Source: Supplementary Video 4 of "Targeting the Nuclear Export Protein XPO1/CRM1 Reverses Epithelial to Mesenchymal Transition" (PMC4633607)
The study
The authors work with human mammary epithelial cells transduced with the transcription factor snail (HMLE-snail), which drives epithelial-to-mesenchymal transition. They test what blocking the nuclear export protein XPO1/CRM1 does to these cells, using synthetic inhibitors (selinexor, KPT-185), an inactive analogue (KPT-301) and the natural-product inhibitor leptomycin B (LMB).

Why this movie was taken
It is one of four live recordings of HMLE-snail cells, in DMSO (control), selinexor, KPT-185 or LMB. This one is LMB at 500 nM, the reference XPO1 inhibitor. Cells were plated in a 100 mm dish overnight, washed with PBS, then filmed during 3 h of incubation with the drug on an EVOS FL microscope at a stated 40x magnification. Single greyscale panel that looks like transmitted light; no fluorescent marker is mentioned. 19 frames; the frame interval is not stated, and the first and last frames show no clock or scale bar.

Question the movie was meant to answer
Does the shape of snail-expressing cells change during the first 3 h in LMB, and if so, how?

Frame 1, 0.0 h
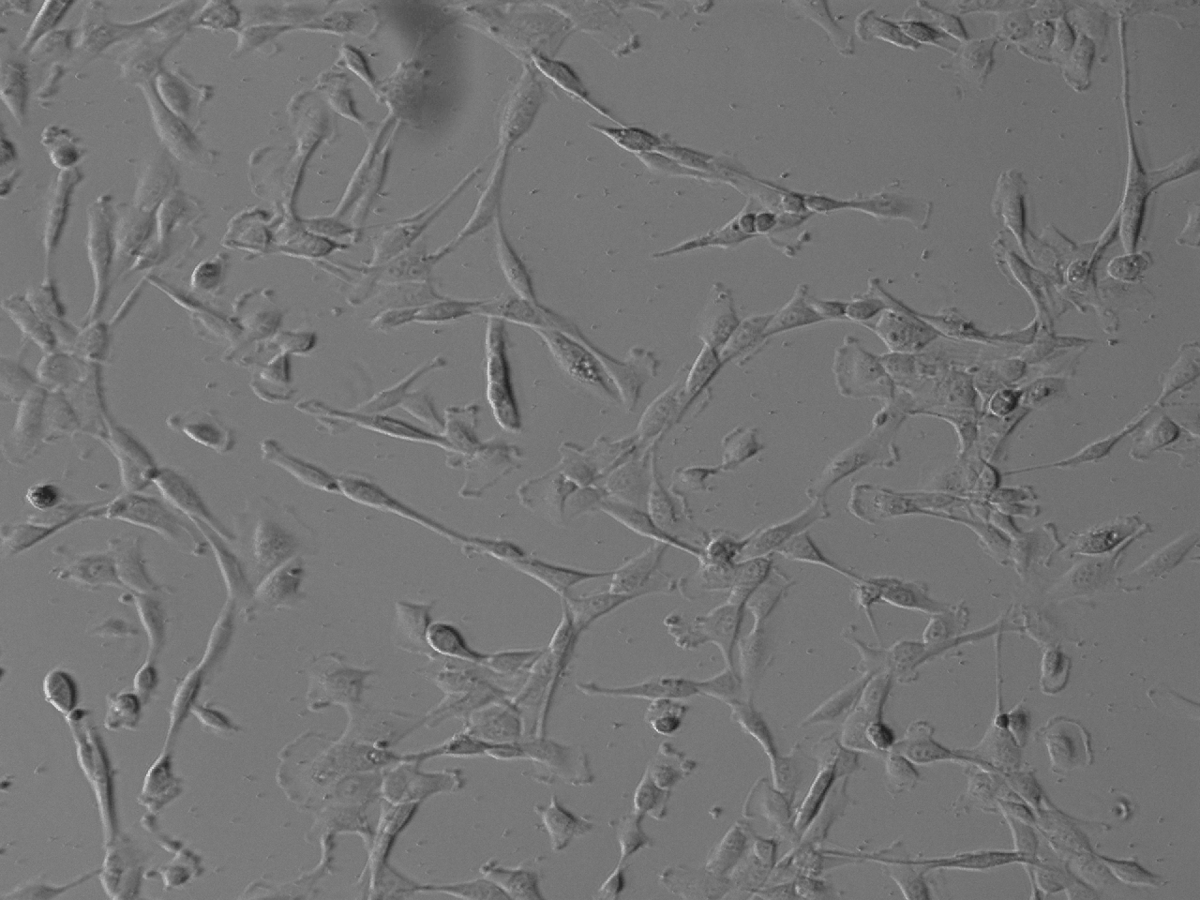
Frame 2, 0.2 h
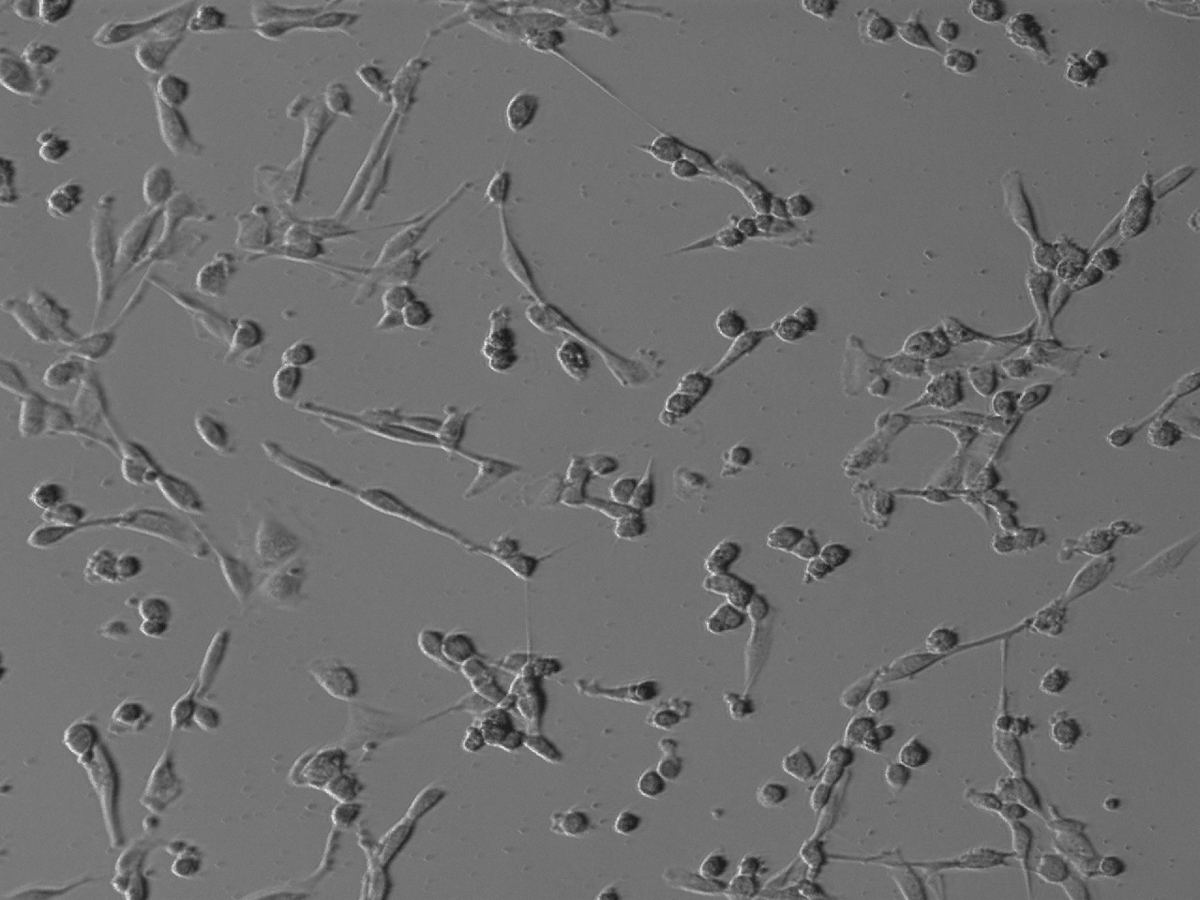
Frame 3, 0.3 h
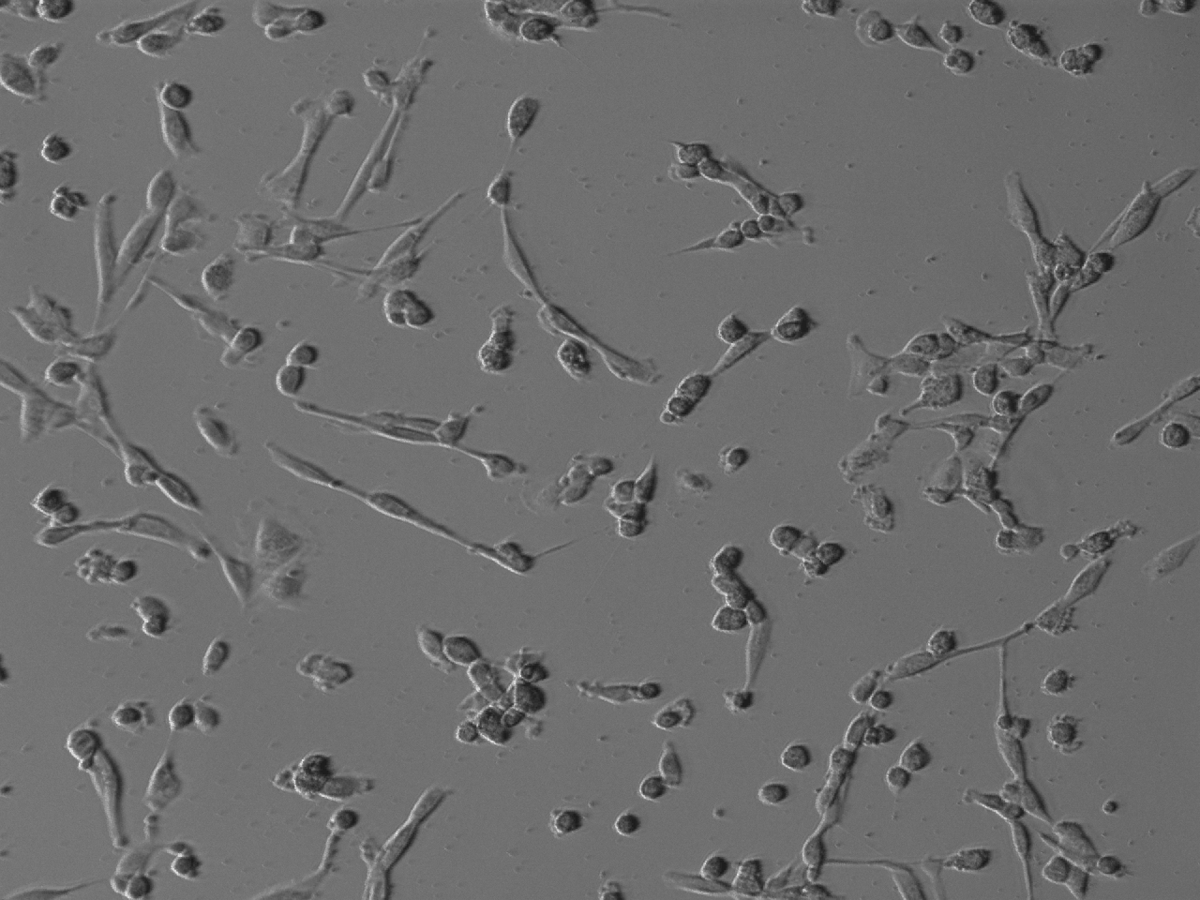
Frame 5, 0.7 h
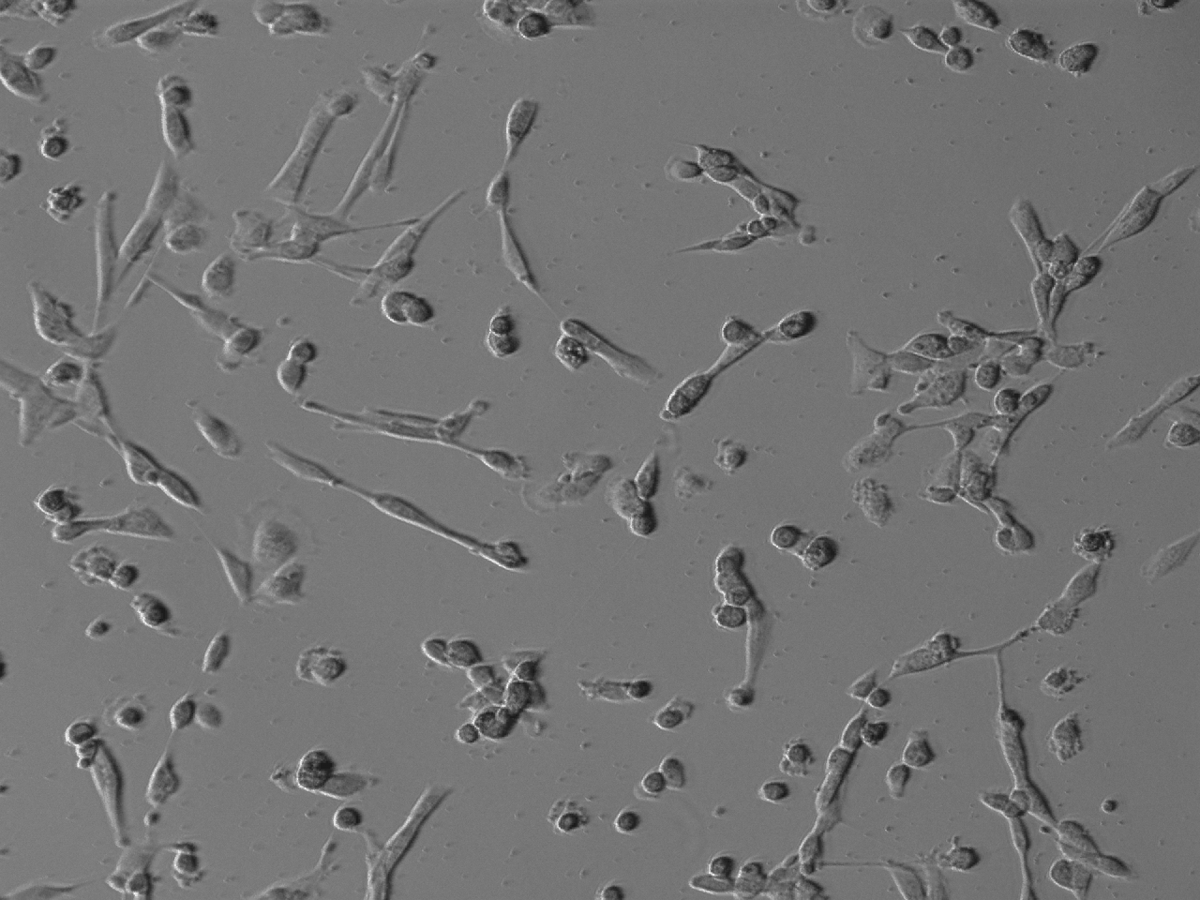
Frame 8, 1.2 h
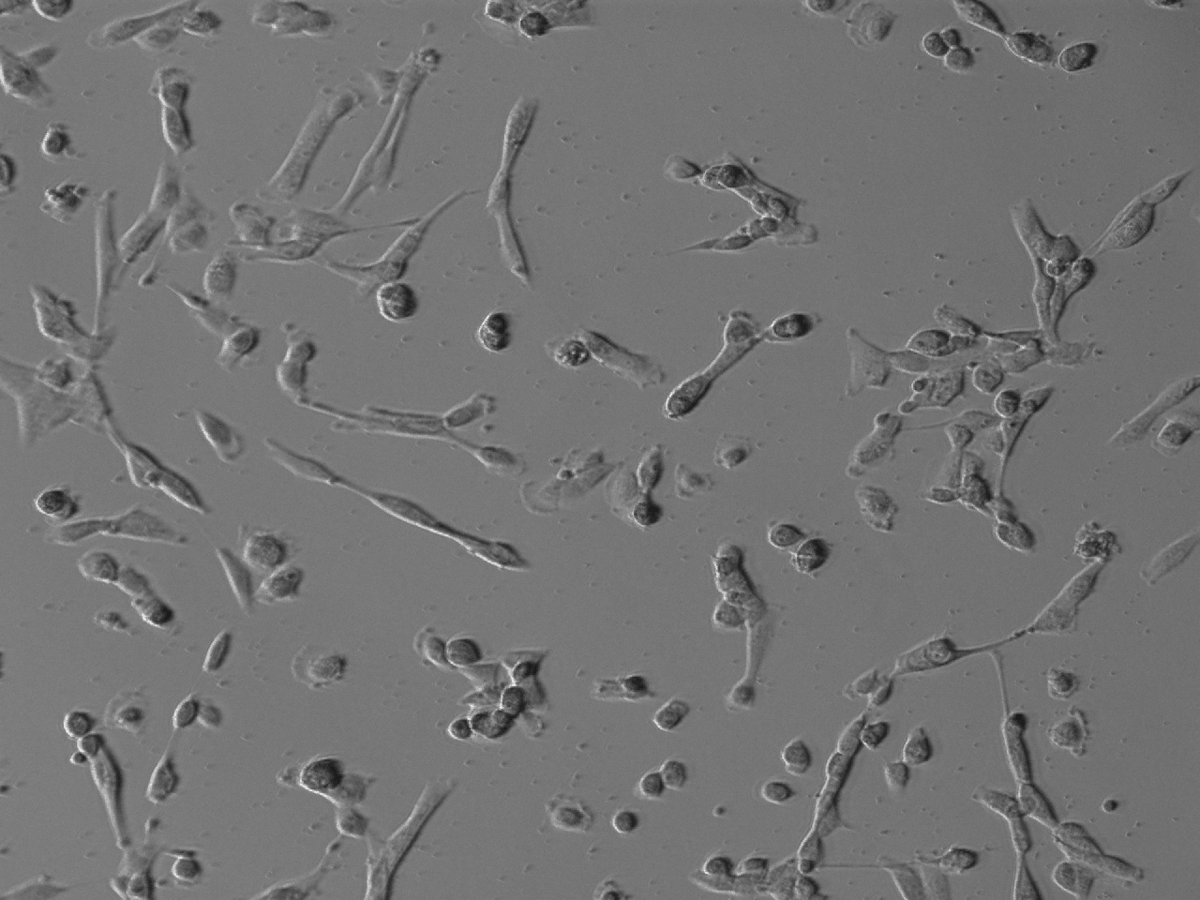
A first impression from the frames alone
Collapse is a single step completed within one frame interval, not a progressive response. Seen: nearly all the large-scale loss of spindles, fans and bridges falls between frames 1 and 2. Frames 3 and 4 add only small losses, and covered area is then nearly level. A build-up of nuclear cargo or a change in transcription would be expected to spread cell responses over a longer time. A step fits an acute trigger of contractility or adhesion loss, such as a fast off-target reaction, a solvent or medium shock, or chelation or cooling during handling. Contrast and focus also change between frames 1 and 2, and a blurred dark shadow is present only in frame 1, so that gap may contain handling or be longer than labelled. The notes say washed DMSO cells did not collapse, so washing alone is a poor explanation.

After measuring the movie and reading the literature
Cells round up early; speed cannot be known
In one leptomycin B movie most of the loss of spread cell shape falls between the first two frames, weaker early changes occur with two related drugs, and the paper's own "3 hrs" picture looks like the fifth of the movie's 19 frames, so neither the speed nor the cause of the collapse can be known.

What could not be tested comes first: there are no pre-dose frames, timestamps, KPT-301 movie, matched LMB vehicle, contractility inhibitor or resistant-XPO1 cells, and each condition is one field. The cause is therefore open.

Between the first two frames of the LMB movie the spread, bridged network of snail-expressing cells becomes rounded, blebbing cells and short chains. Cell-covered area falls 26% at one threshold and 23% at another, 81% and 77% of the whole decline, but only 53% of it at a stricter threshold. Dark compact blobs double, 86 to 180. Correlation between neighbouring frames is 0.27, then 0.61, 0.75 and 0.78, so remodelling continues for several frames. The change is real: bridges and fans vanish, the shift is about 2 px, and specks gain no contrast. Several clusters visibly flatten again by frame 19, but field-wide recovery is not established: the area gain is small and absent at one threshold, and the fall in blobs (-26%) is close to that in DMSO (-21%).

A step this dominant is in 1 of 4 movies. Selinexor and KPT-185 show a weaker early change by blobs (84>109, 103>149; DMSO 131>132), by correlation (0.33, 0.33; DMSO 0.75) and by eye. Area does not agree: it falls more than DMSO at 3x, the same at 4x, and rises at 6x. Their network loss is mostly gradual. DMSO argues against washing alone, but it has 13 frames, its field moved ~13 px at that moment, and its first frame may come from a different stage of handling.

The argument from speed fails on the time base. Supplementary Fig. 1's "3 hrs" panel matches frame 5 of 19 by eye, including a faint arc and a just-broken spindle, while the movie legend gives 3 h for the whole recording; the legends also differ in dose, 300 and 500 nM. The first gap may be about 10 or 45 minutes, or an untimed pause. Neither "too fast for nuclear export" nor "XPO1-dependent" can be claimed.

Rounding within about 15 minutes through ROCK and actomyosin is known in detaching HeLa cells; contraction here is inference. The paper reports the endpoint as EMT reversal, with most marker data at 24 h, FBXL5 siRNA lessening the shape change (Fig. 4C) and mutant-XPO1 rescue only in MCF-7 cells. I found no report of acute rounding by these inhibitors in a limited search.

Verdict: a real, front-loaded retraction in one LMB movie, weaker and threshold-dependent in two SINE movies; speed and cause undetermined.

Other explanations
1) Handling, medium change, cooling or an untimed gap between frames 1 and 2 (30%). For: shadow only in frame 1; change at the first interval in all three drug movies. Against: DMSO, described as washed alike, shows no step although its field shifts ~13 px there. But DMSO has 13 frames, not 19, and its first frame may come from a different stage of handling.
2) LMB-only off-target effect or LMB solvent (10%). For: the dominant step is only in LMB (1 of 4). Against: weaker early rounding in both SINE movies. Not testable here.
3) True mesenchymal-to-epithelial conversion through FBXL5/snail as cause of the step (<5%). Against: cells round, bleb and separate; no epithelial sheets form; marker data in the text are mainly at 24 h. For: FBXL5 siRNA lessens the selinexor shape change in Fig. 4C, though not on this time scale.
4) Pure focus/contrast artefact (<3%). Against: checks.
The first reader's claim that nuclear trapping would be too slow is not secure: selinexor occupancy of XPO1 is found after 1 h, the earliest treatment time in the passages read, and the frame gap is unknown.

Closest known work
Nearest: PMC4633607 (source, opened): same cells and movies; endpoint rounding reported as EMT reversal. Left as new: most of the LMB change is in the first interval, and the "3 hrs" panel matches frame 5. PMC10165398 (opened): HeLa cells losing adhesion in Accutase round over ~15 min at 22 C through ROCK/actomyosin and can respread. Same kind of shape change; different trigger and cells, no XPO1. PMC4811503 (opened): selinexor occupies XPO1 after 1 h; no cell shape. PMC5661660 (opened): review; rapid nuclear trapping of IkBa; no acute rounding in the passages read. PMC5425256 (search summary only): ROCK contraction and blebbing in infected cells. Searches for acute rounding with LMB or XPO1 inhibitors returned no direct report; limited search.

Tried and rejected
Absolute-threshold coverage and hole-filled masks were noisy or flickered; replaced by unfilled masks at three thresholds, which disagree for the SINE movies. Blob decline as proof of recovery rejected, because DMSO declines too. A check returned no output and was redone as a check. LMB frame-1 speck contrast may be contaminated by faint spread cells; KPT-185 is the cleaner focus check. Figure-to-frame match made by eye, since figure pixels were not available to scripts. DMSO mitosis as a clock: daughters stay round ~9 frames, suggesting a short interval there, but it cannot date the LMB movie.

